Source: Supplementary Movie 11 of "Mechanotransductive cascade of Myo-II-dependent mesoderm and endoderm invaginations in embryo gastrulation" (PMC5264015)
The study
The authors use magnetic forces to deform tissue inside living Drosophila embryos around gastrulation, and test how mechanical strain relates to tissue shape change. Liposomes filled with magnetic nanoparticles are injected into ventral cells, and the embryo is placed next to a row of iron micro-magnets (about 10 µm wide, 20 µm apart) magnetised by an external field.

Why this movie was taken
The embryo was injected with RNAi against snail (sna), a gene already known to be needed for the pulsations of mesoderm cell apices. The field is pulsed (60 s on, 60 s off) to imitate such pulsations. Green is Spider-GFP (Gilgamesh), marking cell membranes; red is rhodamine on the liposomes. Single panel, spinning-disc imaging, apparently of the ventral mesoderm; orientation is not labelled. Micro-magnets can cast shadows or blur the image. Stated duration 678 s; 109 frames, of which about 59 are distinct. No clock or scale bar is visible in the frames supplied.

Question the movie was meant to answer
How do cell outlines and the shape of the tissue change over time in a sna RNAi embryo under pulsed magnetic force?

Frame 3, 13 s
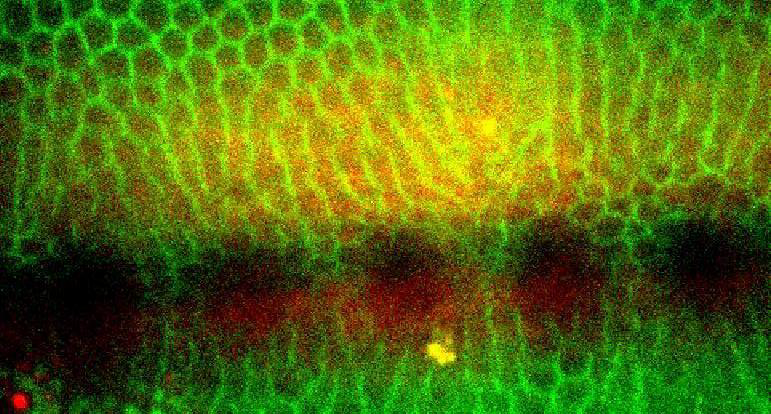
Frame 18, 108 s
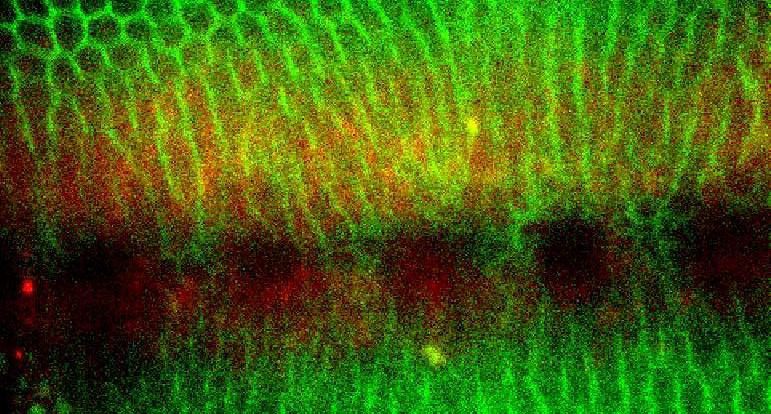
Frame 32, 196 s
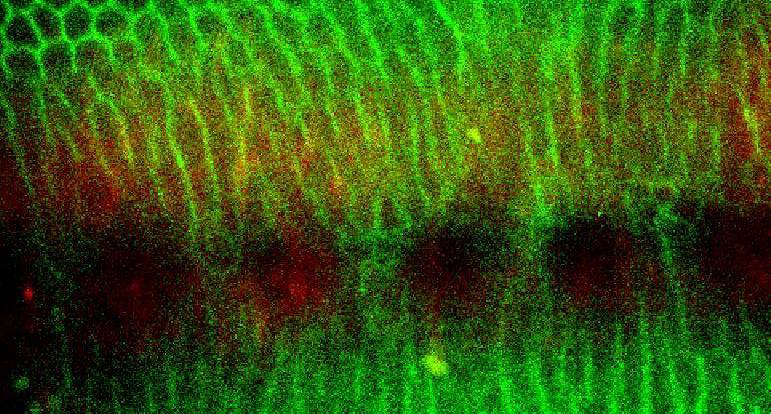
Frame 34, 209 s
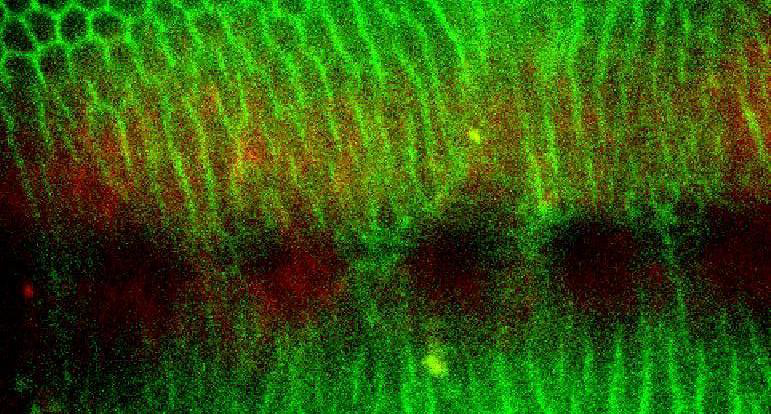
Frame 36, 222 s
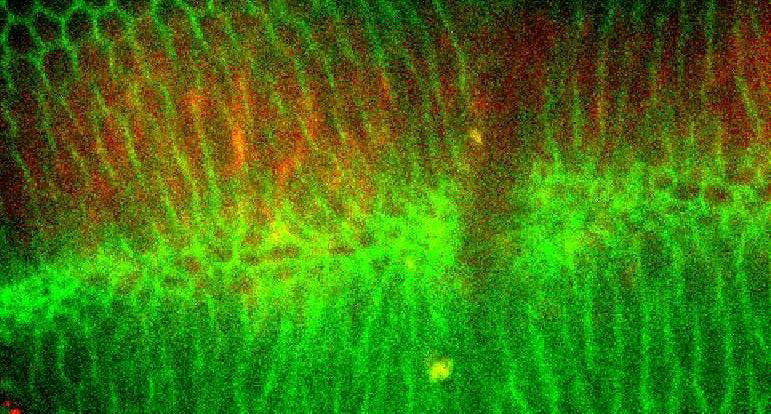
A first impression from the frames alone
Part of the crowded midline is already present at 13 s, before one 60 s pulse could have run within the displayed time. Seen: at 13-38 s small, packed Spider-GFP profiles lie along the band edge. Those at the pool end sit almost exactly where the seam runs when it is uncovered at 222 s, although cells at the far end lie somewhat off the later line. The 0-6 s sheet shows no seam, but it is separated from 13 s by an abrupt change of view. Inference: either undisplayed time, and perhaps pulses, lies in that cut, or ventral cells had begun to narrow without Snail or force, for example through remaining Twist-Fog signalling or incomplete knockdown. This bears directly on whether force started the fold or only continued one, and the notes do not draw that consequence. Oblique sectioning could also make profiles look small.

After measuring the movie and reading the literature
Small midline cells seen early; timing unreliable
In the first view of this one magnetically pulsed fly embryo with the magnets in place, about 17 cell outlines near one end of the future fold look smaller than one group of distant cells, but the movie's clock, cut and focus change prevent any conclusion about whether this came before the force.

The decisive tests cannot be run: no raw timestamps, field log, depth stacks, or the same cells just before the pulse are supplied. Whether force started this fold or joined it therefore stays open.

Seen, in one embryo. When the magnet array first enters view (frame 3), small roundish outlines lie beside its shadow on the right, where the seam later appears. With moderate smoothing, 15-19 profiles per frame have 0.57-0.67 of the area of one upper-left hexagonal group in frames 3-8. These are repeats of the same tissue, not independent samples.

Evidence against a strong reading. At the finest smoothing the difference disappears (p=0.19), although that setting also misses the visible seam at frame 36. In frame 2, boxes vary from 537 to 868 px2 and the box at the same coordinates gives 552, no larger than frame 3. The middle of the band edge is not yet crowded at frame 3. The upper flank is stretched (index 0.24 to 0.40 across the cut), but frame 1 was already 0.33, and the lower flank is unstretched at frame 3 (0.32), reaching 0.57 by frame 6. WT tissue near the limb gives 0.72 with noise before constriction; constricting WT gives 0.54. Unstimulated sna RNAi is mostly flat, 0.76-1.12.

The clock. Frames 2-3 correlate at 0.42 against 0.95-0.96 either side; frames are doubled only from 10. Pitch is unchanged but position or depth is not. By eye, Fig. 4a's 24, 96 and 456 s panels resemble frames 3-6, 30-34 and 36-50, about 13-32, 184-209 and 222-310 s in the file. The two clocks disagree. The figure's label would still put the early view inside the first pulse.

Untested causes. Missing time at the cut is my leading inference (45%); re-centring, described by the authors, could explain the jump alone. Oblique sectioning (20%), constriction before force (15%), rapid response to the first pulse (10%) and array contact (10%) remain. For pre-force constriction: Snail averaged 55%, and one tracked cell elsewhere shrank to about 0.88 by the ON line. Against it: authors saw none in 6 unstimulated embryos.

Repetition failed by measurement in Movie 6, the one other stimulated sna RNAi movie opened.

Nearest known work is the source paper itself; it prints the early panel and dates constriction to 96 s. The review PMC7054018 makes partial constriction without full Fog signalling unsurprising. What remains is a caution about one edited movie, not a new biological result.

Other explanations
All untested as causes. (1) Oblique or shallow section of sloping tissue, about 20%. FOR: depth/position change at cut; frame 1-2 index shifts without any force shown; WT limb effect (0.72 with noise); frame 2 box already 552 px2. AGAINST: roundish closed profiles persist in frames 3-10 on the later seam. (2) Constriction before force through residual Snail or Twist-Fog/T48, about 15%. FOR: Snail 55% of WT on average (Supp Fig 10a); one tracked cell in the single-pulse embryo down to about 0.88 with Myo-II up about 1.8-fold by the ON line (Supp Fig 6c, n=1 cell, read off plot). AGAINST: authors report 0 of 6 unstimulated sna RNAi embryos constricting (Fig 4a), and Movie 10 is mostly flat. (3) Rapid passive squeezing or response within the first pulse, about 10%. FOR: Fig 4a's 24 s label; lower flank and mid box change in frames 3-6. AGAINST: reported pulsation amplitude 17%, smaller than 33-43%. (4) Contact when the array was brought in, about 10%. FOR: array appears at this cut; indentation rescues folding in the same paper. AGAINST: authors state embryos were not squeezed. No pressure measurement exists.

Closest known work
Nearest: PMC5264015 (opened; source). Same embryo appears in Fig 4a; differs in dating constriction to 96 s and not noting early small profiles. PMC7054018 (opened, passages): partial or uncoordinated constriction persists when Fog-pathway parts are lost, and limited shape change after Twist loss; it questions mechanical feedback as primary inducer of mesoderm myosin; no magnetic data. PMC8896829 (opened, passages): snail mutants show ectoderm shortening without invagination. PMC4445457 (opening of abstract only). What is left as new: only that one published movie's first array view already contains small profiles and that its file and figure clocks disagree, a caution and not a biological finding.

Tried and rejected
Zoom change (pitch 30 vs 29 px). Noise as sole source (241 px2). Robustness at all smoothing settings (failed at sigma 2.5, which also misses the frame 36 seam). Replication in Movie 6 (failed by area ratio). Frames 1-2 as baseline for the same cells (correlation 0.42 and depth/position changed). Claim that flanks on both sides were already stretched at frame 3 (lower side was not). Earlier Movie 10 range of 0.77-1.03 corrected to 0.76-1.12. Pixel matching with Fig 4a was not possible; matched by eye.

